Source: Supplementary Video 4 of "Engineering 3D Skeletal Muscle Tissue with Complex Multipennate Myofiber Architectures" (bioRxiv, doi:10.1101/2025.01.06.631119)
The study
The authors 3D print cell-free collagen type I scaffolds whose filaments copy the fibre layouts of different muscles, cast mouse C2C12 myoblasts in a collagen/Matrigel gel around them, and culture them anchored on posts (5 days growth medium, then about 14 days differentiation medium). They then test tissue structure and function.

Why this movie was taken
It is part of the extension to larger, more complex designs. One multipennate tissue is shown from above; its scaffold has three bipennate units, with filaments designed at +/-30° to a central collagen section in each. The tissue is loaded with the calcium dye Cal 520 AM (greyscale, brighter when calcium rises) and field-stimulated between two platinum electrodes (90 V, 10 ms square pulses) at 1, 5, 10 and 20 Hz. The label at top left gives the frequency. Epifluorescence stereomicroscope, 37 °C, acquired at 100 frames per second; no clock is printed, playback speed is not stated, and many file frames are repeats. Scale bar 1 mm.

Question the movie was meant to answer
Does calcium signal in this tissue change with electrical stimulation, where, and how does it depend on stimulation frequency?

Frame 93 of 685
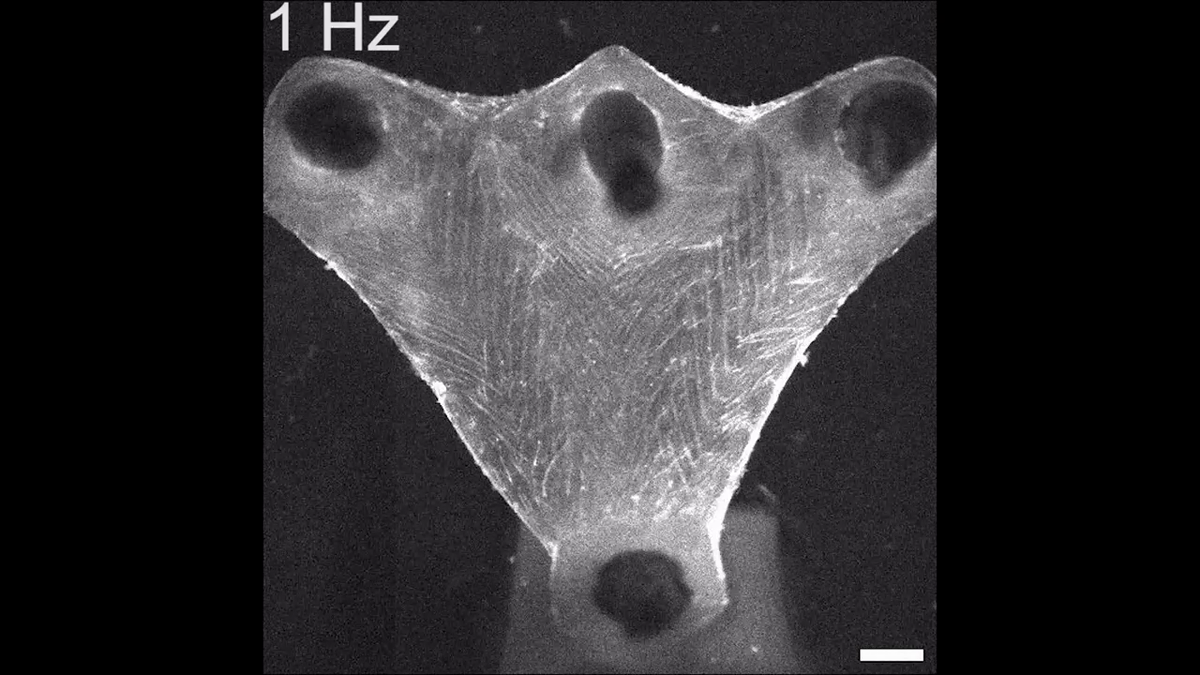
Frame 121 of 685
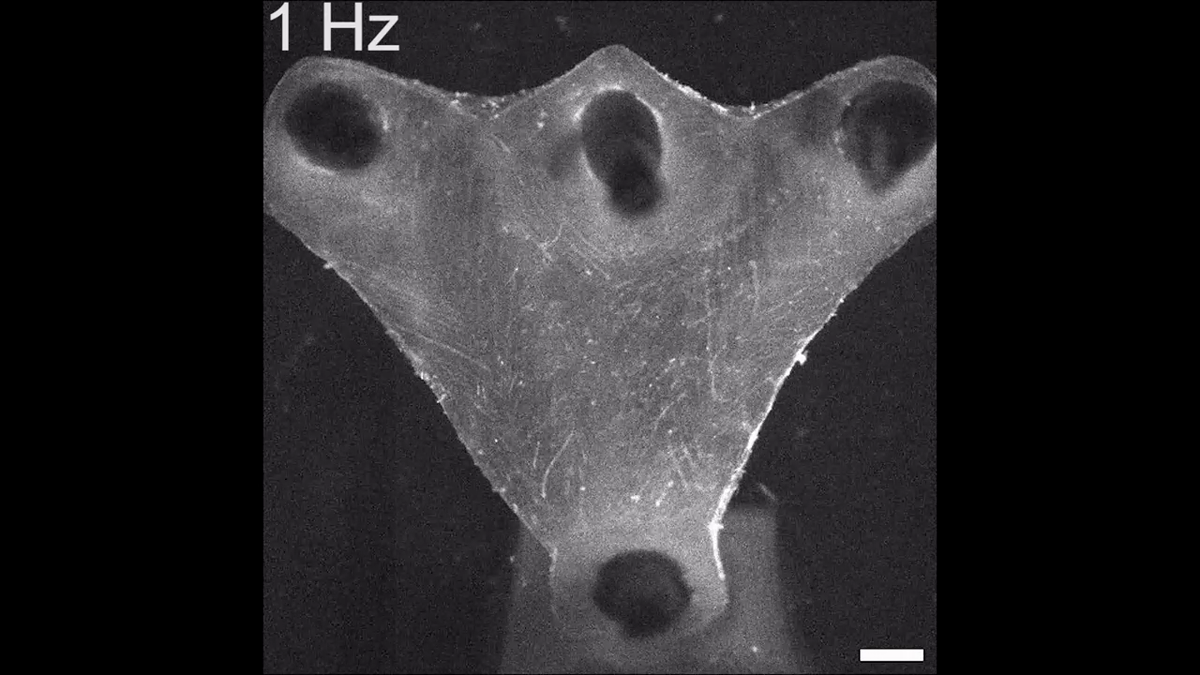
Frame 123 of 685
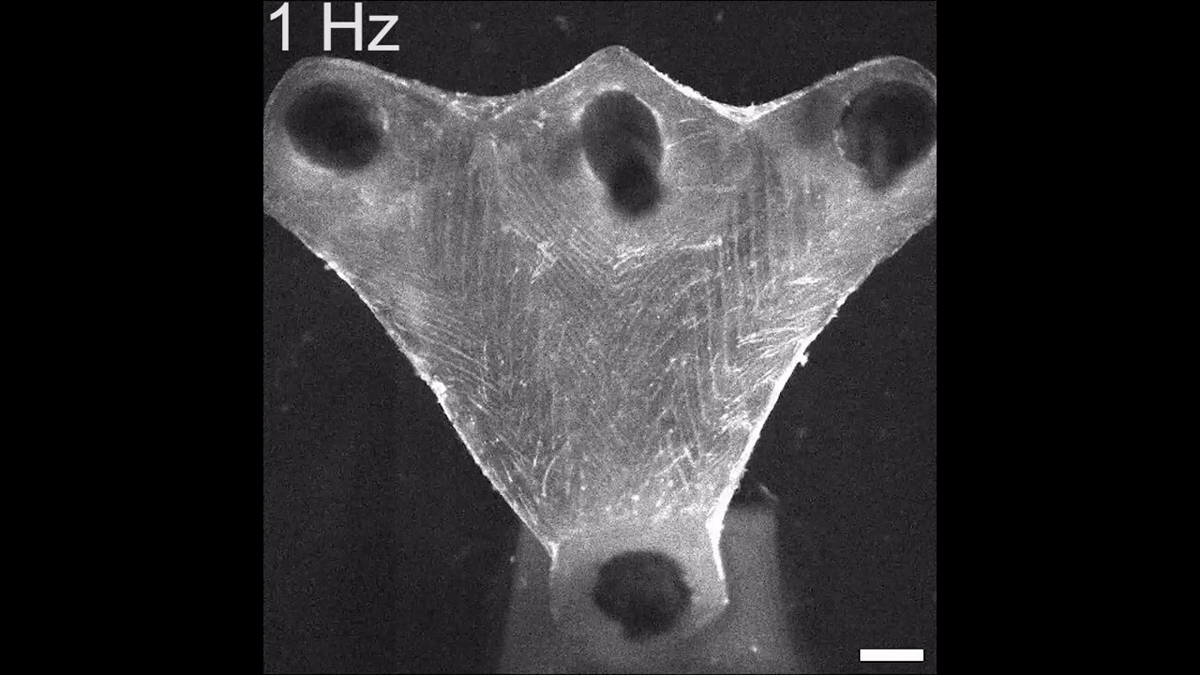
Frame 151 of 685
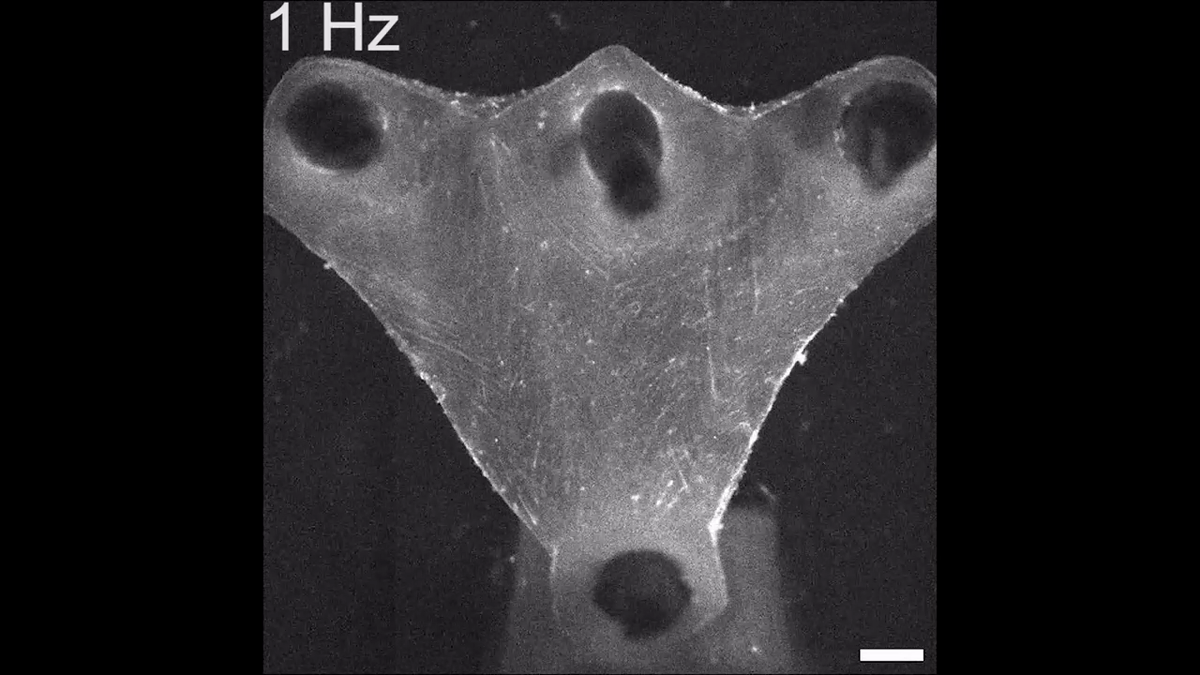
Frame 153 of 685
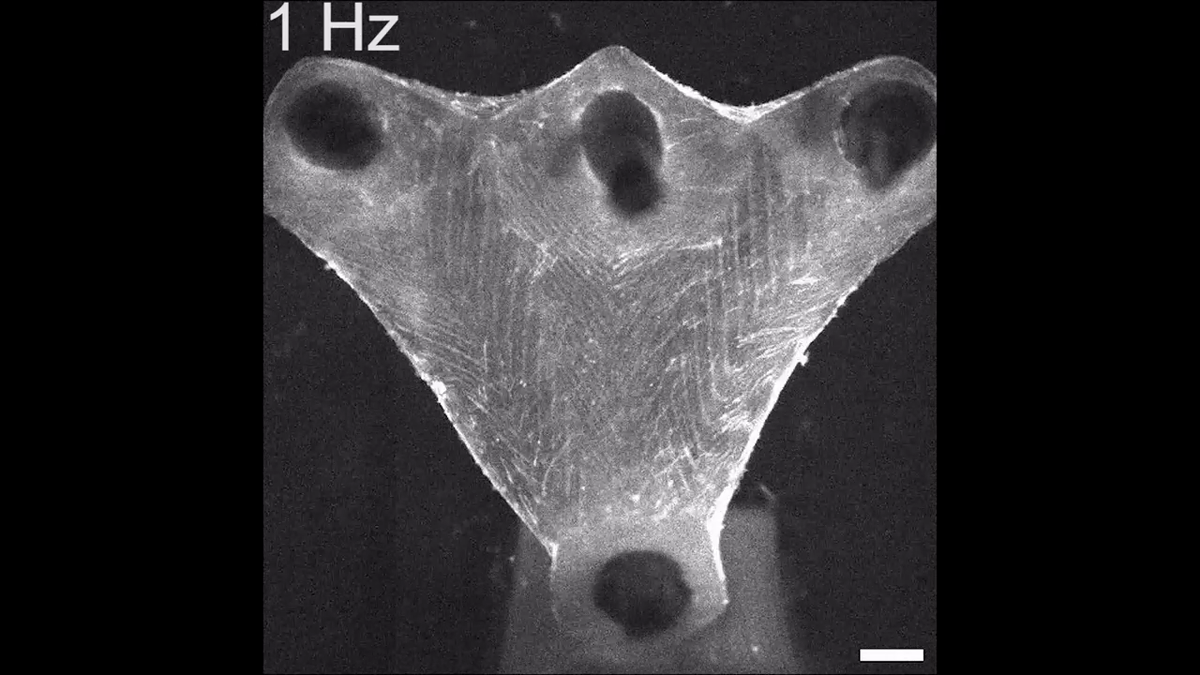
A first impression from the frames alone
Each 1 Hz pulse restarts local spontaneous firing in a repeatable order. Seen: shared rises occur at frames 93, 123, 153, 183 and 213. Between them, separate groups refire at nearly repeatable delays: oblique patch at about 8-10 frames, kinked cell at about 12, steep group at about 14. The long fibre varies more (6-8 frames). Established: spontaneous activity is known in C2C12 myotubes, and external pulses can reset oscillators. Inference: the pulse resets several independent pacemakers, or sets off after-discharges whose delay depends on local recovery. The patch's 8-frame rhythm does not divide into 30 frames, so chance alignment is unlikely. The background describes only evoked responses. Caveat: only four to five cycles, read about every second frame.

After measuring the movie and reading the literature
Muscle fibres echo each pulse on fixed delays
In lab-grown muscle given one electric pulse per second, many separate fibres flash with calcium again 0.2 to 0.6 seconds later, each on its own repeatable delay, and they are less active in the short stretches filmed before a pulse train starts.

What cannot be tested here comes first: no movie has omitted or jittered pulses, long unpaced stretches, voltage or drugs, so the cause of the pattern is inferred.

The pattern itself is real. Between shared 1 Hz responses, fibres light up again in a repeatable order. Pulses fall every 30 file frames, so the file plays in real time. The kinked cell refires 12 frames (0.4 s) after 5 of 5 pulses, the steep group at 14 in 5 of 5, and the oblique patch at 8-10 in 4 of 5 detected cycles. The long fibre is loose and ran through one pulse. Of 70 automatic sites, 50 had events in every cycle and 36 of those kept their first latency within an SD of one frame, against 2% expected. The other sites were irregular, silent in some cycles, or slow decays. The noise does not repeat and the tissue hardly moves then.

The next event is predicted better from the pulse (1.16 frames error) than from the cell's own earlier rhythm (2.65; n=117), with no dependence on the preceding gap. Repeatable timing appears in 4 of 4 other movies. The prediction test supports reset in three and is null in the bipennate tissue.

The interpretation needs narrowing. 'Restarts spontaneous firing' implies that these cells fire anyway. Live frames before a train begins show less activity than equally long windows late in 1 Hz cycles, in 11 of 11 clips from 5 of 5 tissues, with pixels chosen only by their evoked response: 5-10% against 20-30% here, 0-3% against 19-31% in the convergent tissue, but only 2-3 fold less in the bipennate one. Much of the between-pulse activity therefore looks like after-discharge. Against this, the stretches last 0.2-1 s, come from other clips, are not silent, and the evoked yardstick was larger in those clips. Ongoing pacemakers reset by the pulse remain a serious rival, and a mixture is plausible. Low chloride conductance in immature muscle is only a guess from myotonia.

The source text calls the firing spontaneous and independent. Its Fig. S1 nevertheless plots small secondary peaks 0.3-0.4 s after successive 1 Hz pulses, without comment. The population effect is thus partly in the paper; single-site timing and the quieter pre-train stretches are not. Repetitive firing after a stimulus is a known muscle behaviour, and I found no report of it with fixed delays in engineered muscle in the papers searched.

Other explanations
1. Ongoing spontaneous pacemakers reset by each pulse (first reader; the source text says many myotubes contract spontaneously). For: several sites fire at even 8-10 frame intervals, the long fibre ran through pulse 93, some activity precedes trains. Against: that activity is 3-5 times lower than between pulses in this tissue. 30%. A mix is plausible.
2. Harmonic entrainment (3:1 or 4:1) built up over a 1 Hz train. Not separable from reset at one fixed rate. The patch's 8-frame rhythm cut to 6 by the pulse, and the kinked cell's 12-frame latency after gaps of 4 or 8 frames, favour per-pulse reset. 7%.
3. Recoil or stretch-triggered events. Small shift and site-specific delays argue against; stretch activation of single cells is not excluded. 2%.
4. Double pulses, looped clip, compression, chance. Contradicted by differing delays, non-repeating noise and the shift null. <1%.

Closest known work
Source preprint 10.1101/2025.01.06.631119 (opened): nearest. Same tissues, spontaneous firing stated, secondary peaks plotted. Left as new: per-site fixed latencies in five tissues, the reset test, and lower activity before trains.
PMC10640616 (opened, passages): paced C2C12 myotubes with negligible spontaneous activity; delayed, erratic and freezing responders. No fixed-delay refiring after each pulse in the passages read.
PMC5095645 (opened, passages): spontaneous, partly synchronised bursts in cultured rat myotubes; no stimulus-locked refiring there.
PMC6190753 (opened, passages): spontaneous spiking of primary myotubes; direct stimulation is future work.
PMC5760720 (opened, passages): engineered human muscle, spontaneous and evoked calcium; no after-events in those passages.
PMC11461784, PMC10604815 (abstracts only): repetitive discharge in myotonia with ClC-1 loss; similar behaviour, diseased muscle.

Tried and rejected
A first detector using frame-difference noise was too strict: only 8 of 83 sites, median latency SD 1.8 frames, half <=1; replaced by prominence >=35% of each site's range (56 of 83 sites). First pre-train comparison used 1 Hz amplitudes and sites chosen for 1 Hz activity, so biased; redone with each clip's evoked amplitude and evoked-only pixels, which shrank the contrast. Frozen pre-train frames rejected. Looped clip rejected. Rhythm during 5-20 Hz not testable: gaps are shorter than the delays. The 5 Hz pre-train stretch was measured only in V5. One script ran out of memory and was rerun. The tissue-centre control box gave noise-sized peaks only.

